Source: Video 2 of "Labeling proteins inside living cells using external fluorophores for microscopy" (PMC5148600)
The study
The authors use the pore-forming bacterial toxin streptolysin O (SLO) to open the membrane of living mammalian cells for a short time, load dyes, nanobodies or antibodies that normally cannot enter, let the cells reseal, and test the method in several kinds of fluorescence imaging.

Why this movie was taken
It is the single-molecule tracking example. Living human U2OS cells were transfected for a few hours with 2xmCherry-K560, a truncated dimeric kinesin-1, then treated with SLO and sparsely labelled with an anti-RFP nanobody carrying the far-red dye ATTO647N, which binds mCherry. One panel, apparently the ATTO647N channel alone, in a false-colour scale (black, red, yellow, white) that appears to show intensity. mCherry does not appear to be shown. About 0.2 s per frame (200 ms exposure); the printed clock (min:s) runs from 00:00 to 00:36; playback is 3x real time. Probably at 30°C, though some recordings were at room temperature. No scale bar.

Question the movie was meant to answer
Can separate labelled spots be made out inside the cell, and how does each behave over time?

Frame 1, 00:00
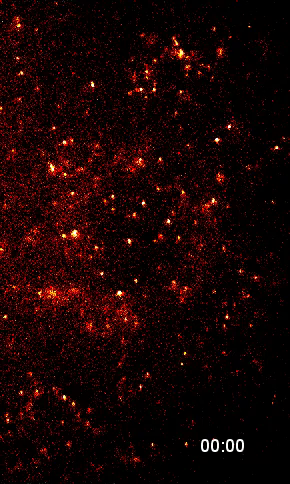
Kinesin-1 normally carries cargo toward microtubule plus ends, which mostly point to the cell periphery in cells like these. Its two motor heads step hand over hand, 8 nm per ATP. K560 keeps the heads and dimerizing stalk but lacks the cargo-binding, autoinhibitory tail, so it is constitutively active. In other work it walks at somewhat under 1 µm/s for about a micrometre before detaching. Here, SLO pores briefly admitted the anti-RFP nanobody, and sparse labelling should mark only a few motors. The movie tests whether these can be followed individually in a resealed cell.

The cell now holds many separate ATTO647N spots over a grainy haze. A motor held on a microtubule would move only 0.1–0.2 µm during a 200 ms exposure and stay compact, whereas freely diffusing motors or unbound nanobody would smear, so the haze is probably partly this soluble pool, plus out-of-focus signal. Small spots are candidate single motors; larger, brighter patches may be several motors, aggregates or nanobody trapped in vesicles. Each dimer carries four mCherries, so brightness alone cannot count motors. A short row of spots toward the lower left could follow a microtubule, but one frame cannot show who is walking.

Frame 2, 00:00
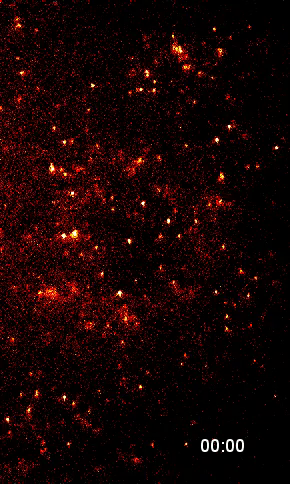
From one exposure to the next, the labelled molecules split into two kinds of behaviour: some stay put and others come and go. Many of the brightest compact spots, including several across the middle of the cell, hold their positions. These are probably paused or immobilised motors, or nanobody held in vesicles or stuck to the glass. One interval is a weak test, though: a motor walking at full speed moves only about half a spot width in 200 ms, so slow or even ordinary walking is not excluded for the less sharp spots.

Fainter spots turn over: some near the right-central cluster vanish or dim while others appear nearby. Motors binding and releasing microtubules would do this, but so would dye blinking, bleaching, drift out of focus or, for the dimmest, noise. Pairing them as steps of one motor would be guesswork. The row at lower left keeps two spots but loses fainter members, so it gives no added support for a microtubule track.

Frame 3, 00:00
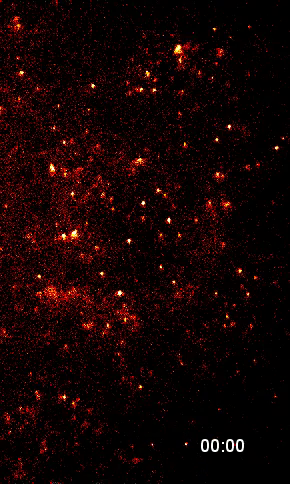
The immobile population persists, while the changes lie in fainter or more diffuse signal. The bright compact spots through the middle of the cell again hold position, adding weight to paused or trapped molecules rather than motors in full-speed runs. K560 lacks its autoinhibitory tail, so self-inhibition is an unlikely reason for these pauses; obstacles on the microtubule, aggregation or nanobody in vesicles are likelier.

Among them, a faint signal near the centre brightens into a compact spot with a weaker neighbour, as expected if a motor slowed by binding a microtubule, though blinking or a focus change would look the same. The elongated patch near the top contracts into a brighter focus, and a spot on the right dims and broadens. Such reshaping suggests clusters or vesicles jostling or shifting in depth. More spots in the lower-left row fade, further weakening the case for a track there.

Two molecules, one rising into the upper cluster and one above and left of the cell centre, have now shifted the same way in both steps, by one to two spot widths. They are candidate walkers, but three positions are too few to call a run.

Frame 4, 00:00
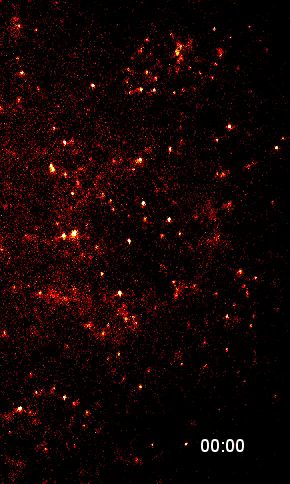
The brief visitor near the cell centre is gone: the compact spot and weaker neighbour that had just brightened are no longer there. It was compact for only a few tenths of a second. K560 typically stays bound for about a second in other work, making this a very short encounter with a microtubule, a blink, or a pass through focus.

The immobile molecules persist, including the brightest central spots and the close pair to their left. A motor at full speed would have covered about 0.3–0.5 µm since the first frame, so their stillness now argues for pausing or trapping.

Two molecules do cover that distance. One, below the upper cluster, steps upward again, and one above and left of the cell centre steps downward; each has moved about two spot widths in three steps of one direction. That is what a motor walking on a microtubule should do, although four positions remain a short record.

The upper patch breaks into dimmer foci, so its earlier contraction was transient. A bright spot appears at lower left without a traceable origin, perhaps a dye switching on.

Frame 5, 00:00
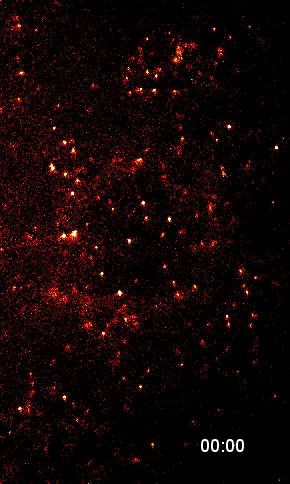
Directed transport is emerging from a labelled pool that keeps exchanging between compact and spread-out signal. The molecule climbing toward the upper cluster takes a fourth step in the same direction, reaching about three spot widths in 0.8 s, and the one above and left of the cell centre continues downward, though dimmer. Both travel at about kinesin-1's known speed if the spots are diffraction-limited, and the fixed central molecules rule out stage drift.

Toward the cell's dim side, an irregular smear gives way to a compact spot with a halo, and a faint neighbour sharpens in place. A molecule between the central spots does the reverse, going from compact to a dim blur. Motors binding and leaving microtubules would probably look like this, since a bound motor barely moves during an exposure and a free one blurs, but focus changes or blinking could produce the same pattern.

A broad, double signal farther toward the dim side becomes a thin streak pointing a different way, suggesting a loosely held or diffusing particle. One bright isolated molecule fades to a faint blur, probably by release or loss of focus.

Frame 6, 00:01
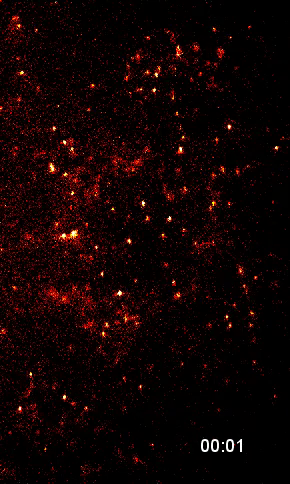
Several labelled molecules switch between spread-out and compact states almost in place, while the two walkers each move on. Right of the upper centre, a diffuse patch condenses into one of the brightest compact spots beside a neighbour that barely moves; farther left, a faint smudge also sharpens. Conversely, a bright elongated signal in the hazy central region dissolves into the surrounding blur. Motors captured by, and released from, microtubules would probably look like this, although focus shifts, blinking or a vesicle moving in depth remain possible.

Below the upper cluster, a compact spot shifts upward and outward for the second exposure running and stretches slightly, as expected of a motor stepping along a filament. Other spots line up between it and the newly condensed one. They could share a microtubule, but their near-simultaneous appearance does not show one motor travelling along it. At lower left, a spot brightens at the end of a faint line, modestly reviving the possibility of a track there.

The molecule climbing into the upper cluster takes another step upward, now with a second, fainter one ahead of it on nearly the same line. The immobile set persists.

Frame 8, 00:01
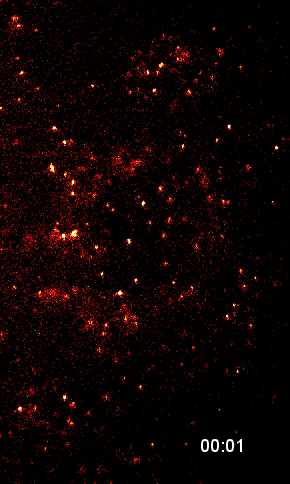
Labelled motors now walk in several places at once. In the upper cluster, a compact spot shifts upward and slightly toward the cell's dim side in two similar steps, brightening as it goes, and the earlier climber follows on nearly the same line, so two motors probably share a microtubule. The bright molecule that recently condensed below this cluster makes a similar shift in the same direction, but dims. The one just above it keeps stepping the same way, fainter. Nearby fixed spots do not move, which rules out stage drift. If the spots are diffraction-limited, each mover covers roughly 0.2–0.5 µm in about 0.4 s, near kinesin-1's known speed.

The molecule above and left of the cell centre sharpens again farther along its downward path, having covered about four spot widths since the first frame.

The other faint spots aligned below the cluster dim, so a shared track there is unproven; the revived lower-left line is also lost. Elsewhere, a central molecule fades in place, probably through release, bleaching or defocus, while a smudge nearby sharpens, as expected if a diffusing motor were captured. The immobile set otherwise persists.

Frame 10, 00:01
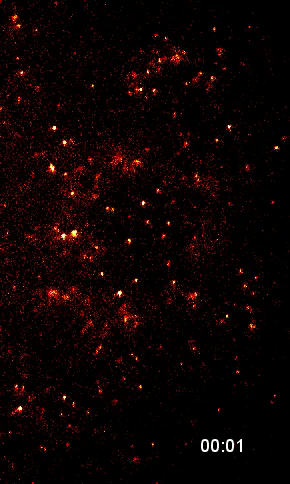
The walkers keep going, which makes directed transport the best explanation. The leading motor in the upper cluster advances upward over both exposures, more in the second, then dims. The follower behind it keeps stepping the same way, while a neighbour beside it holds still. The leader's small sideways drift now reverses, so that component was probably localisation error or track curvature.

The molecule that condensed below the cluster also continues upward and outward, dimming, and has now covered about three spot widths in 0.8 s. Above and left of the cell centre, the downward walker comes to rest close beside a stationary molecule after roughly five spot widths in under two seconds, close to kinesin-1's speed if the spots are diffraction-limited. Several molecules moving at one pace in different directions are hard to explain by jostling or drift, and suggest microtubules running several ways.

In the upper cluster, one molecule appears and stays put, suggesting capture, while another lasts a single exposure, perhaps a brief encounter or blink. The immobile set otherwise persists.

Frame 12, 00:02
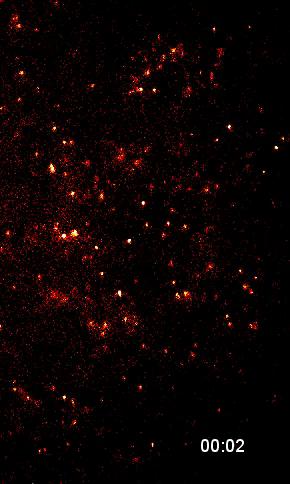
Individual runs end while another continues. The motor that led in the upper cluster fades out, but the follower keeps walking upward and has now covered about seven spot widths in just over two seconds, at about kinesin-1's speed if the spots are diffraction-limited. Below the cluster, the upper of the two outward movers also continues, while the recently condensed one is lost, as expected of release or bleaching. The walker that reached a stationary molecule above and left of the cell centre fades too, whereas its neighbour stays.

On the dim side, a broad smear spreads, then resolves into two compact spots side by side, as expected if diffusing motors were caught on microtubules, though a focus shift could do the same. A smudge left of centre also sharpens and brightens over both exposures.

At lower left, a bright stationary molecule vanishes within one exposure, probably by blinking, bleaching or release. An oblique streak appears nearby; it is too long for one walking motor in 200 ms, so rapid diffusion or several molecules along a filament is likelier.

The brightest central molecules have now held for about two seconds, longer than a typical K560 run, strengthening the case for trapping.

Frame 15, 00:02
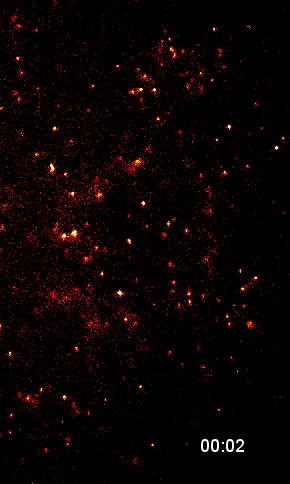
Directed walking continues alongside exchange between bound and diffuse states. On the dim side, the left molecule of the recently captured pair fades within about two exposures, while its partner stays compact, gains a close neighbour and creeps outward by more than a spot width, so capture there led to movement. Above and right of the cell centre another molecule starts stepping outward, and right of centre a third moves down and outward. The upper-cluster walker also advances, more slowly than before. Nearby fixed spots do not share these shifts.

Two distant molecules, one left of the upper cluster and one to its lower right, brighten for a single exposure and then dim without moving. Blinking, a small focus shift or fleeting overlap with another molecule fits these flares, so brightness alone is weak evidence of binding. A compact spot also appears below the cluster in the last exposure, with no traceable origin.

The oblique lower-left streak breaks into shifting haze, favouring rapid diffusion over molecules held along a filament. The brightest central molecules remain fixed, lengthening their apparent trapping to nearly three seconds.

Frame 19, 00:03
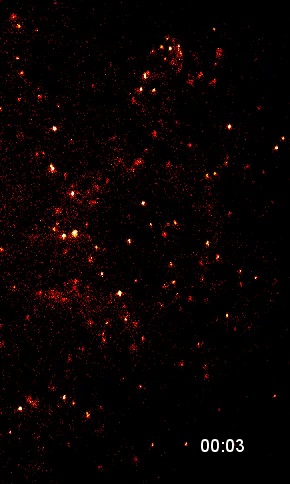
Above and right of the cell centre, a labelled motor walks steadily outward over four intervals, by about two and a half spot widths, and ends compact beside a new neighbour. It stays traceable in every exposure and moves at roughly 0.8–1 µm/s if the spots are diffraction-limited, so this is an ordinary kinesin-1 run rather than a slow one. Right of centre, another molecule walks outward at a similar pace, and on the dim side a faint one sets off outward. The long-tracked climber in the upper cluster also advances about two and a half spot widths.

Not all captured motors walk. A smear in the upper cluster becomes a compact molecule in the first exposure, then stays at one point to the end of the interval. A focus change is less likely because the two fixed neighbours stay sharp, so this looks like a bound but stalled motor.

Elsewhere binding seems brief: the molecule below the cluster brightens, then fades, and the dim-side smear disperses. At lower left, the bright stationary molecule that had vanished flashes back at the same place, so that loss was blinking. The brightest central molecules remain fixed after nearly four seconds, still favouring trapping.

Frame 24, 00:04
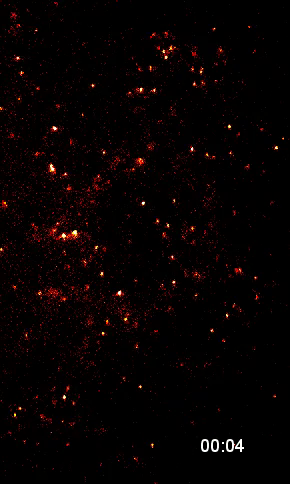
A labelled motor on the cell's dim side now gives an unusually clean run, walking outward in even steps through all five intervals, about two and a half spot widths in one second. Right of centre a second walker keeps pace with it. If the spots are diffraction-limited, both are close to kinesin-1's known speed. The climber in the upper cluster, by contrast, has stopped and brightened after about eleven spot widths in all, perhaps at the end of its track or against an obstacle.

Stationary molecules meanwhile switch off. Two bright ones, one above the close bright pair left of centre and the other to its right, hold position, then each falls to near background within about one exposure, at different times. A vesicle or aggregate with many dyes should dim gradually, so these probably carried very few dyes and bleached or blinked. The brightest central molecules hold beyond four seconds.

Above and right of the cell centre, the walker disappears at the next exposure, by release or bleaching. Nearby, a faint smear sharpens over the last two exposures into a bright spot, as expected of capture by a microtubule. The stalled upper-cluster molecule moves upward about two to three spot widths, mostly in its first step, which fits slip and rebinding.

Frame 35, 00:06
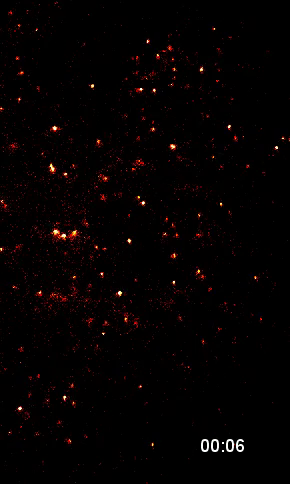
Kinesin-1 walks in several directions in these two seconds. The molecule recently captured above and right of centre runs inward about eight spot widths in just over two seconds, at kinesin-1's pace or slightly faster, and meets a newly appeared stationary spot; the two end as one bright spot, so this convergence is a real approach and not just unequal fading. In the upper cluster, the molecule that had stalled sets off upward and covers about six spot widths, so a pause can end in a normal run. On the dim side the steady outward walker continues, by another six spot widths.

Other molecules bind and stay. Just right of centre, a compact spot appears early and then holds its place for the rest of the interval. A motor walking at full speed would have moved one to two micrometres, so this is probably capture followed by stalling, though nonspecific sticking could look the same. Beside the close central pair, an already labelled site brightens two- to threefold over several exposures. Several molecules collecting or a slow focus change explains this better than one binding event.

Inward and outward runs together suggest microtubules of mixed orientation here, or bent tracks, because K560 walks only toward plus ends.

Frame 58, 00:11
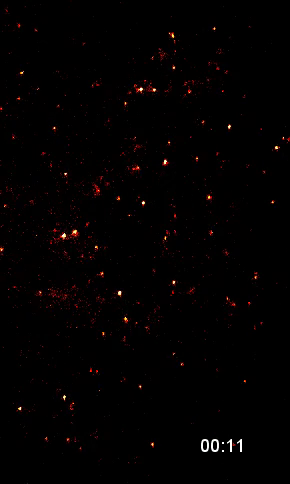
Over these five seconds the bound population turns over while motors keep making runs of a few seconds. On the dim side one walks outward for about three seconds and covers some eight spot widths. Right of centre another walks up and outward for about six, then slows to a stop, and from about 00:10 a third covers about four. Each moves at roughly three spot widths per second, near kinesin-1's speed if diffraction-limited.

The large elongated patch left of centre holds its brightness, then falls in steps over about two seconds and is gone by the last second, while its small neighbour stays. Above it, a bright molecule drops to a lower level near 00:09 and stays there. Such stepwise losses suggest clusters, or dimers with several nanobodies, losing dyes. The leftmost of the three bright spots beside the central pair instead falls back to its earlier, dimmer level within the first second.

New molecules also settle and hold: one just left of centre for over three seconds, another above and right of it for about two. These look stalled or stuck.

In the upper cluster, the left of the two fixed neighbours blurs near 00:09, then sharpens again in place, while its partner stays compact, so blinking or rebinding fits better than defocus. The central haze thins further.

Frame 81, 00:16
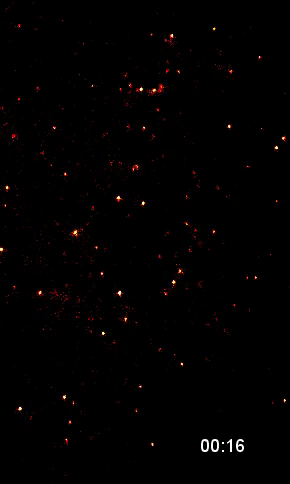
Motors right of the cell centre walk downward in parallel while the long-lived immobile set loses members. One molecule there holds still, then from about 00:14 moves down about four spot widths in 1.4 s; a second, above and to its right, moves the same way and about as far over nearly the same time. Similar direction and timing suggest neighbouring microtubules of the same polarity. Below the upper cluster, another molecule makes a short upward run near 00:12.

The left member of the close bright pair left of centre holds until about 00:14, then is gone within one or two exposures while its partner stays, which favours dye bleaching or release over a focus change. The bright molecule in the upper middle likewise keeps its brightness and then drops out abruptly at 00:13, as expected of bleaching or release of a molecule with very few dyes.

One molecule above the cell centre does the opposite, roughly doubling in brightness in place over several seconds while its neighbour stays nearly constant. More labelled molecules collecting there, or a slow change in depth or illumination, could explain this. The fixed upper-cluster neighbours persist.

Just right of centre, a stationary molecule is joined by two others in a short oblique row, perhaps on one microtubule. The diffuse haze thins further, consistent with bleaching or depletion of the mobile pool.

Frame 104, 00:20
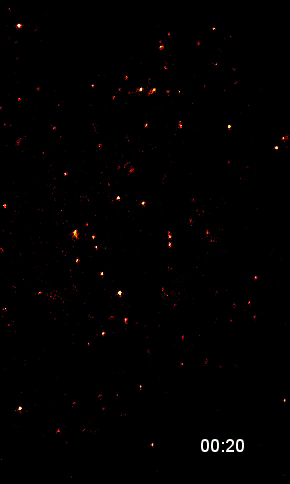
The cell gives one more short run while bound molecules keep turning over. On the dim side above centre, a molecule bright near 00:18 shifts outward and upward in even steps over about 1.2 s, by three to four spot widths, then is lost. If the spots are diffraction-limited, its pace is close to kinesin-1's known speed. Left of it, a molecule that had held still makes a smaller shift in a similar direction, then vanishes. Fixed neighbours do not move.

The stationary molecule above the cell centre that had been brightening goes dark for a single exposure near 00:18 and returns at full strength. Several independent dyes would not switch off together, so this spot probably carries one dye, and its earlier brightening need not mean that motors collected there.

The oblique row loses its two outer members within about the first second, while the middle one lasts more than four, so the row now gives little support for a shared microtubule. Above it, fluctuating signal stretches into a line and resolves into two spots, perhaps motors caught along one filament.

Beside the bright patch left of centre, a molecule appears around 00:17 and holds for about three seconds, fitting capture with stalling, or sticking. Several stationary molecules at the left disappear around 00:18–00:19, while the central set persists.

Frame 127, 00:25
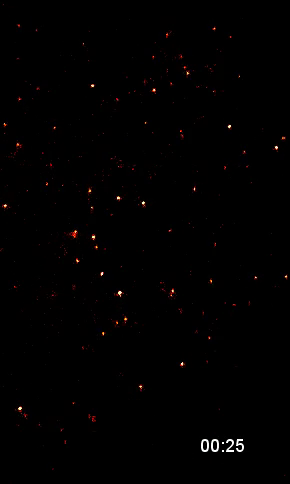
Kinesin-1 now makes its longest clear run so far. Right of the cell centre, a molecule sharpens by 00:21, then walks toward the top of the cell until 00:25 at constant speed, covering about eleven spot widths with little sideways drift, while the bright central molecules stay fixed. If the spot is diffraction-limited, this is roughly 3 µm at 0.7–1 µm/s. Individual K560-type motors in living COS cells averaged 0.83 µm/s over 0.91 µm (PMC2749942), so the pace is typical and the run long. Near 00:23–00:24 it catches up with a molecule that had been nearly still; the two merge, brighten, and only one goes on at the same speed, so an exchange of identity there is possible.

A second motor, lower and farther outward, walks outward from 00:22, then bends toward the top of the cell and continues, as if following a curved microtubule or changing tracks. A third makes a shorter upward run above them.

Elsewhere, the pair I suggested was caught along one filament blurs and disappears by 00:23. The left of the two long-held upper-cluster neighbours vanishes near 00:24 while its partner stays, favouring bleaching or release over defocus. Lower in the cell, a new bright molecule holds for over three seconds, probably stalled or stuck.

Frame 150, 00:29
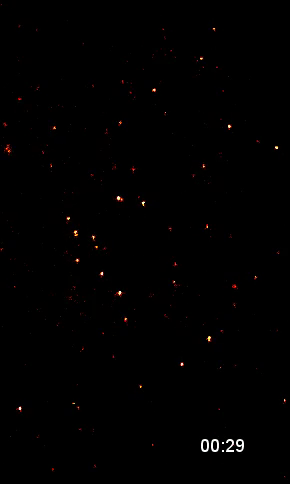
Kinesin-1's long run continues and then stops. The motor right of centre dims out for two exposures near 00:25–00:26, reappears on the same line where steady walking would have put it, and advances until about 00:27, some five spot widths beyond its last position. A dim spot then stays there. From beside it a faint molecule moves sideways and then toward the top of the cell by 00:29, perhaps a motor changing microtubule or a second one. Below the upper cluster, another molecule walks upward about four spot widths around 00:26–00:28.

A further walker approaches the left of two fixed central molecules from about 00:27 at full kinesin speed, merges with it, then emerges on its other side roughly two seconds later, moving more slowly. Its path is continuous, so a motor passing a fixed molecule is the likeliest reading.

Right of centre, one molecule lights up at 00:26 at the site that went dark near 00:20, flares near 00:29, goes dark for an exposure or two, then returns. Blinking, perhaps with brief company at the site, fits better than fresh binding each time. Below it, another molecule brightens and then holds for over three seconds, suggesting a stalled or stuck motor. A long-held molecule at upper left loses nearly all its signal during 00:29, favouring bleaching or release, since other immobile spots persist.

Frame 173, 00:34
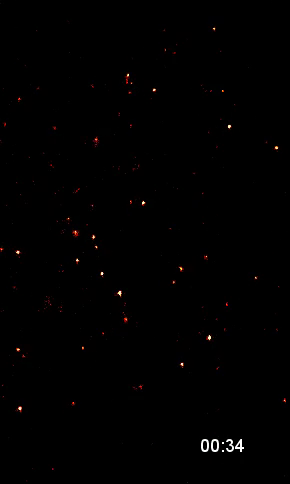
Kinesin-1's passing motor continues its run and then stalls. After emerging to the right of the fixed central molecule, it advances toward the second fixed molecule by three to four spot widths. It starts at roughly half the speed of the other walkers, slows smoothly, and sits nearly still after about 00:32. The fixed molecules show this is not drift. A smooth slowdown suggests a crowded or obstructed track; in purified systems, single kinesin-1 motors pause, often permanently, at obstacles on the microtubule (PMC6783262). A tethered particle remains possible.

On the cell's outer side, above and right of the centre, another molecule held almost still around 00:31, then walks upward and outward for over two seconds, about six spot widths, at roughly three spot widths per second. This normal pace at the same moment argues against a cell-wide shortage of ATP as the cause of the slowdown.

The left fixed molecule vanishes in one exposure during 00:32, while its partner and the mover remain, favouring bleaching or release over defocus. Near the top, another molecule shifts about two spot widths, mostly in the first second, holds until 00:32, then disappears: perhaps a short run, stall and loss, but weak evidence.

At the left edge, a molecule appears by 00:31 and holds for about three seconds, probably stalled or stuck. Most of the central immobile set persists.

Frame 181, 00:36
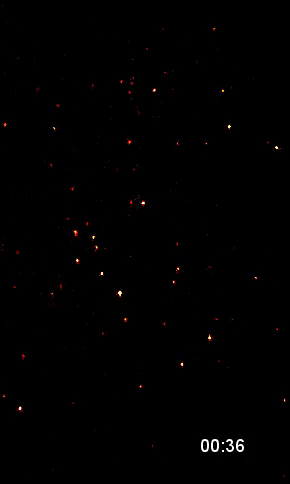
Kinesin-1's stalled passing motor stays arrested, while another labelled motor pauses and sets off in a new direction. The stalled one, near the fixed central molecule, holds its place, so it has been nearly still for about four seconds. That favours stalling or tethering over free diffusion.

Down and to the left of a bright fixed molecule in the upper right, the motor that had just run upward and outward rests for a few tenths of a second, then steps away to the left in small, regular steps, about four spot widths in 1.4 s. This is the same pace as the other runs, roughly 0.7–1 µm/s if diffraction-limited. Such a sharp turn suggests a switch to a crossing microtubule, although a second motor starting from the same place could look alike, and the spot is dim.

Just below the persistent upper-cluster molecule, another molecule appears and stays put for about a second before vanishing, probably a brief binding event without detectable walking. The cluster's bright left member also disappears, and the left-edge molecule loses most of its signal in the last exposure, probably by bleaching, blinking or release.

Much of the central immobile set persists. Individual spots can be followed, and walkers, though outnumbered at any moment, are clear.

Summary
K560 is a constitutively active kinesin-1 dimer that walks along microtubules by ATP-driven steps. The ATTO647N nanobody makes some motors visible: a bound motor should form a compact spot, while freely diffusing motors or nanobody blur into haze. At the start the cell holds many spots over strong haze, and fainter molecules repeatedly sharpen or smear, probably as motors bind and release. The haze halves in about two seconds and is nearly gone by 00:16.

Directed movement runs through the whole movie. At least thirty molecules walk in even, one-way steps for about one to four seconds, at about three spot widths per second, while long-lived fixed spots show no drift. If spots are diffraction-limited this is roughly 0.7–1 µm/s, matching the 0.83 µm/s of single K560-type motors in living COS cells (PMC2749942). Clear examples run at 00:00–00:04 into the upper cluster, 00:03–00:07 and 00:08–00:11 on the dim side, 00:05–00:07 inward, and 00:21–00:27 right of centre, the longest. Most head outward, but some go inward or change direction. Meanwhile stationary molecules appear, blink and vanish, often in a single exposure.

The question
Yes for spots: separate labelled molecules are resolved throughout, most easily after 00:10 when little haze remains. Behaviour can also be followed for many of them. Some stay fixed for all 36 s; some appear, hold for seconds and disappear; some walk at a steady speed, and a few pause and start again. Walkers are a minority at any moment, but too ordered to be chance pairings. Faint, diffusing or crowded molecules, mainly in the first seconds, often cannot be followed. Without the mCherry channel or a microtubule label, the movie cannot prove that each spot is one motor, or always separate release from bleaching, blinking or defocus.

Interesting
1. Many molecules stay fixed although K560 lacks its inhibitory tail. About half of the spots present almost throughout lie where hardly any mobile molecules appear, several of them beyond the apparent cell edge, so these are probably stuck to the glass; hydrophobic ATTO647N is known for such binding (PMC3774629). Others, inside the cell, could be stalled motors, aggregates or nanobody in vesicles. The immobility is certain; its cause is not. Image mCherry alongside, label untransfected SLO-treated cells, and depolymerise microtubules.

2. Motors meet, pass and turn. Around 00:27–00:32 a walker passes a fixed molecule, then slows and stops before another, while a different motor still walks at full speed, so a local obstacle is likelier than low ATP. The near-normal speed of most runs suggests that resealed cells have ATP and usable tracks. I am confident of the paths, and unsure of the causes. Label microtubules, calibrate the scale, and compare speeds and pauses with cells not treated with SLO.

3. The haze fades in seconds while many fixed spots keep their brightness and others blink or drop out in one step. The fixed spots are probably single or few dyes that survive well, so the haze may include autofluorescence or a pool that bleaches or is depleted differently. I am confident of the difference, but not of its cause. Vary light dose, add dark intervals, count bleaching steps, and image unlabelled cells.

